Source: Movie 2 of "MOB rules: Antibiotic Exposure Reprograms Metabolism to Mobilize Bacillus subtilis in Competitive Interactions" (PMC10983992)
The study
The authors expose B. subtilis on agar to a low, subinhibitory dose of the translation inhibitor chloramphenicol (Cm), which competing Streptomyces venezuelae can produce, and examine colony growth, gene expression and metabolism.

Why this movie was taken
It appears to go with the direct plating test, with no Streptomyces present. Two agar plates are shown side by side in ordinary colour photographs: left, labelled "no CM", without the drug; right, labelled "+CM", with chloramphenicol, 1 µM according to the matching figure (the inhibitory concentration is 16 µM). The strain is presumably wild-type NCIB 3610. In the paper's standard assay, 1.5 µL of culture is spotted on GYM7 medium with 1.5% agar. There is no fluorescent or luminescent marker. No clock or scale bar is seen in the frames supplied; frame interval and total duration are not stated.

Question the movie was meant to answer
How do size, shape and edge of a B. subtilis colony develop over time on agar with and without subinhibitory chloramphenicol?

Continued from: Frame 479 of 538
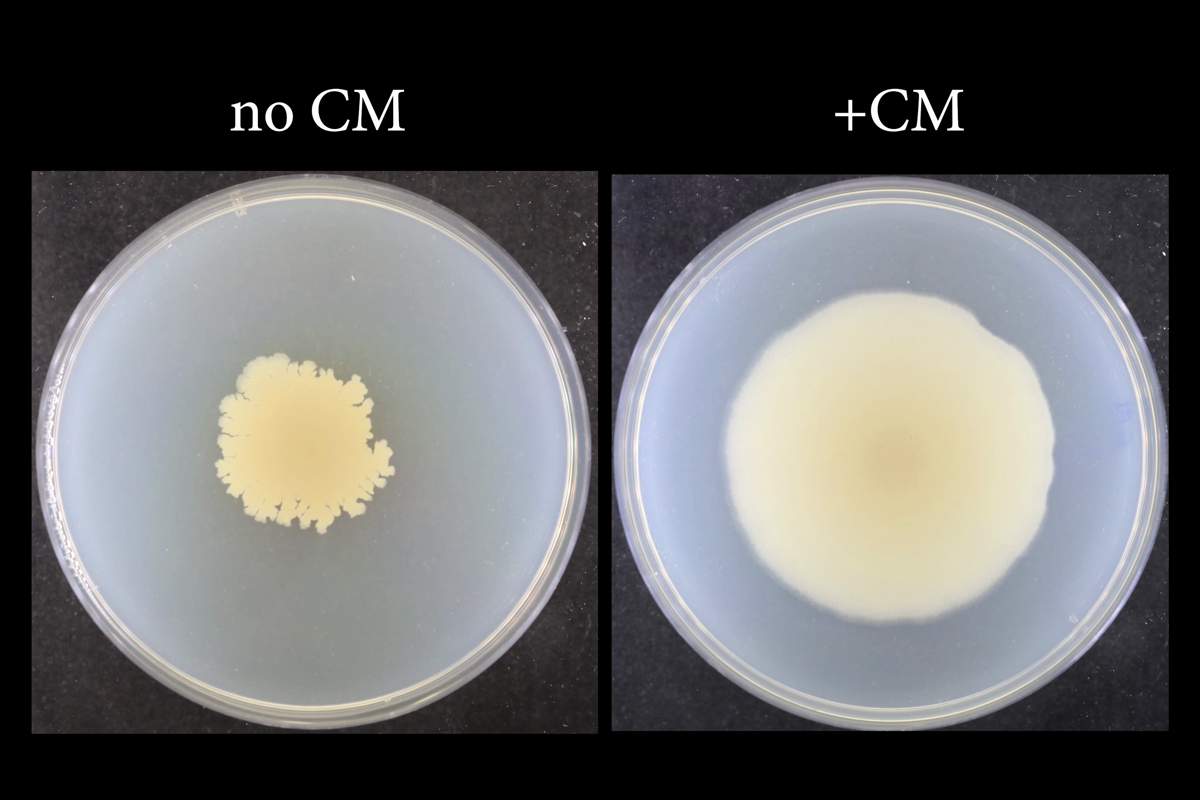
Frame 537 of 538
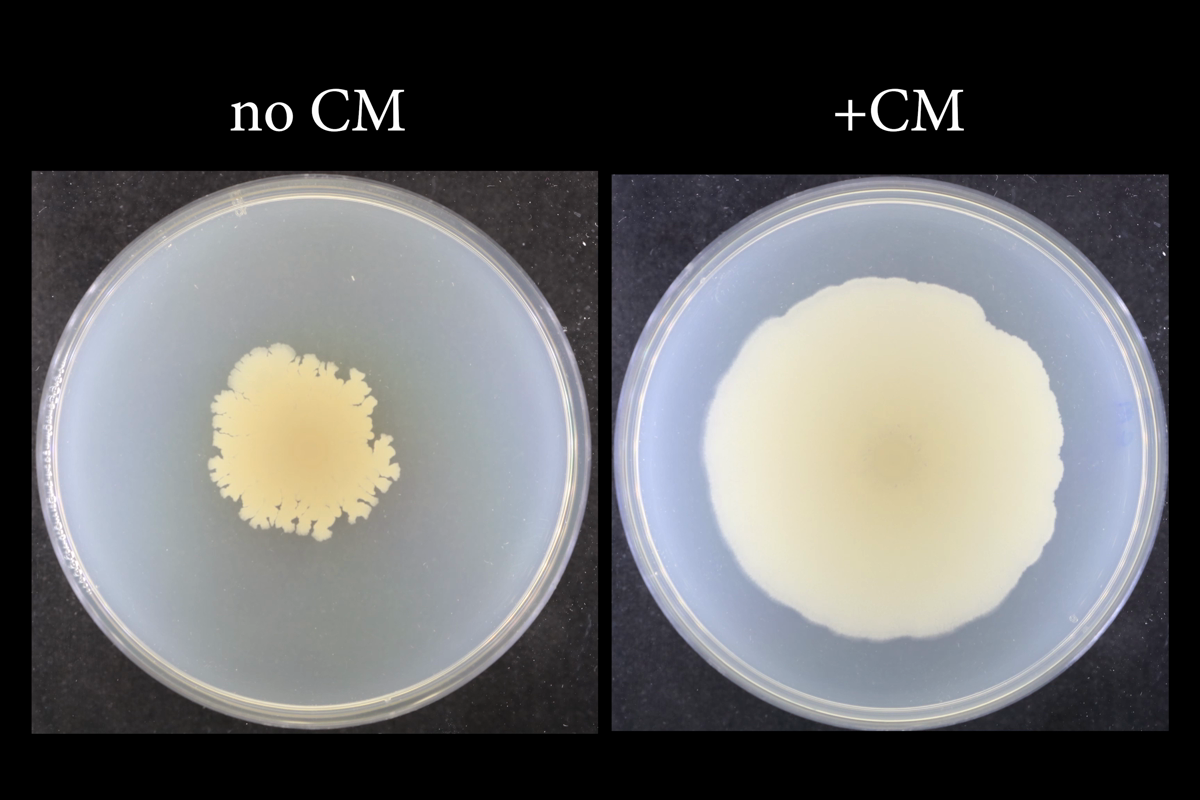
The chloramphenicol-treated *B. subtilis* are losing their coherent sliding front and slowing further. Their colony gains about 9% in width, over a quarter slower per frame than in the last interval and slowing throughout. The notched side advances only about 40% as far as the opposite, softer rim. Crisp, shallow lobes multiply there and appear along much of the remaining edge by frames 518–537. Where cells lose their thin leading film, they apparently move less and neighbours uncouple, as in the untreated colony. Drying or local nutrient decline could cause this. Nearness to the plate wall explains it poorly, because the faster side has the narrower gap.

Untreated lobes keep nearly their previous pace and remain cleft. The area difference therefore almost stops growing, at about 3.9-fold. In this pair, the drug delays early growth but then favours broad, coherent spreading that eventually weakens; the mechanism remains inferred.

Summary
*Bacillus subtilis* colonises agar by turning nutrients into cells and moving its edge outward, by crowded cells pushing or, when surfactin and hydrated matrix wet the surface, by sliding. Untreated founders became visible by frame 26, and chloramphenicol-treated founders around frame 37. Stalled ribosomes probably slowed early growth, since the lag had reached more than 20 frames by frame 71. Untreated cells then formed opaque lobes (frames 94–139) that advanced slowly, with deepening clefts, to the end. Their sudden widening between frames 129 and 130 is probably a gap in that plate's recording, worth about 15 frames of growth. Treated cells sent out thin projections that merged into a translucent skirt by about frame 173, overtook the untreated colony between frames 182 and 202, and thickened behind the front. Their edge advanced at a nearly constant pace until about frame 411, as expected if an active rim drives it and older cells fall behind. It then slowed, first along one side, where it notched from about frame 456 and became lobed. By frame 537 the treated colony covered roughly 3.9 times the untreated area.

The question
Without drug, the colony appears earlier, then stays small, opaque and cleft. With subinhibitory chloramphenicol, it starts later and smaller (frame 71), overtakes between frames 182 and 202, and becomes broad and nearly circular with a soft, closed edge (frames 275 and 411), which turns shallowly lobed by frame 537. For this pair of plates, the movie answers the question about size, shape and edge clearly. The apparent gap would make the untreated colony older than the treated one in later frames, so it cannot explain the treated colony's lead. The early delay, however, depends on both plates having been started together, which the movie does not show. As a general drug effect the answer is partial: there is one colony per condition, no clock or scale bar, and plate moisture could differ. Earlier work did report maximal sliding at about 1 µM chloramphenicol (PMC5821984). The movie itself does not show the mechanism; sliding is inferred from the thin, coherent front.

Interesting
1. Treated cells delay growth yet later spread faster, so the drug may shift resources from biomass to spreading. The reversal is clear; the cause is uncertain. Near *Streptomyces venezuelae*, cells lacking flagellin still mobilised but cells lacking surfactin or exopolysaccharide did not (PMC5821984). Test the same mutants on replicate chloramphenicol plates, measuring both cell counts and area.

2. The treated front slows and becomes lobed late, first along one side (frames 456–537). Drying, declining drug, nutrient shortage or a variant lineage could explain this. The change is clear, its cause unknown. A sliding colony in the study's reporter movie also ends with an uneven, notched edge, so it may not be peculiar to this plate. Re-spot cells from both sides on fresh plates with and without drug, sequence them, control humidity and measure local chloramphenicol.

3. The treated colony's founding centre turns dull by about frames 264–275 and hardly widens while the front moves away. It may mark starved, lysed or sporulating founders that stay put. I am moderately sure it is fixed in place, but not of the cell state. Count viable cells and heat-resistant spores by radius, and image a sporulation reporter with a dead-cell stain.

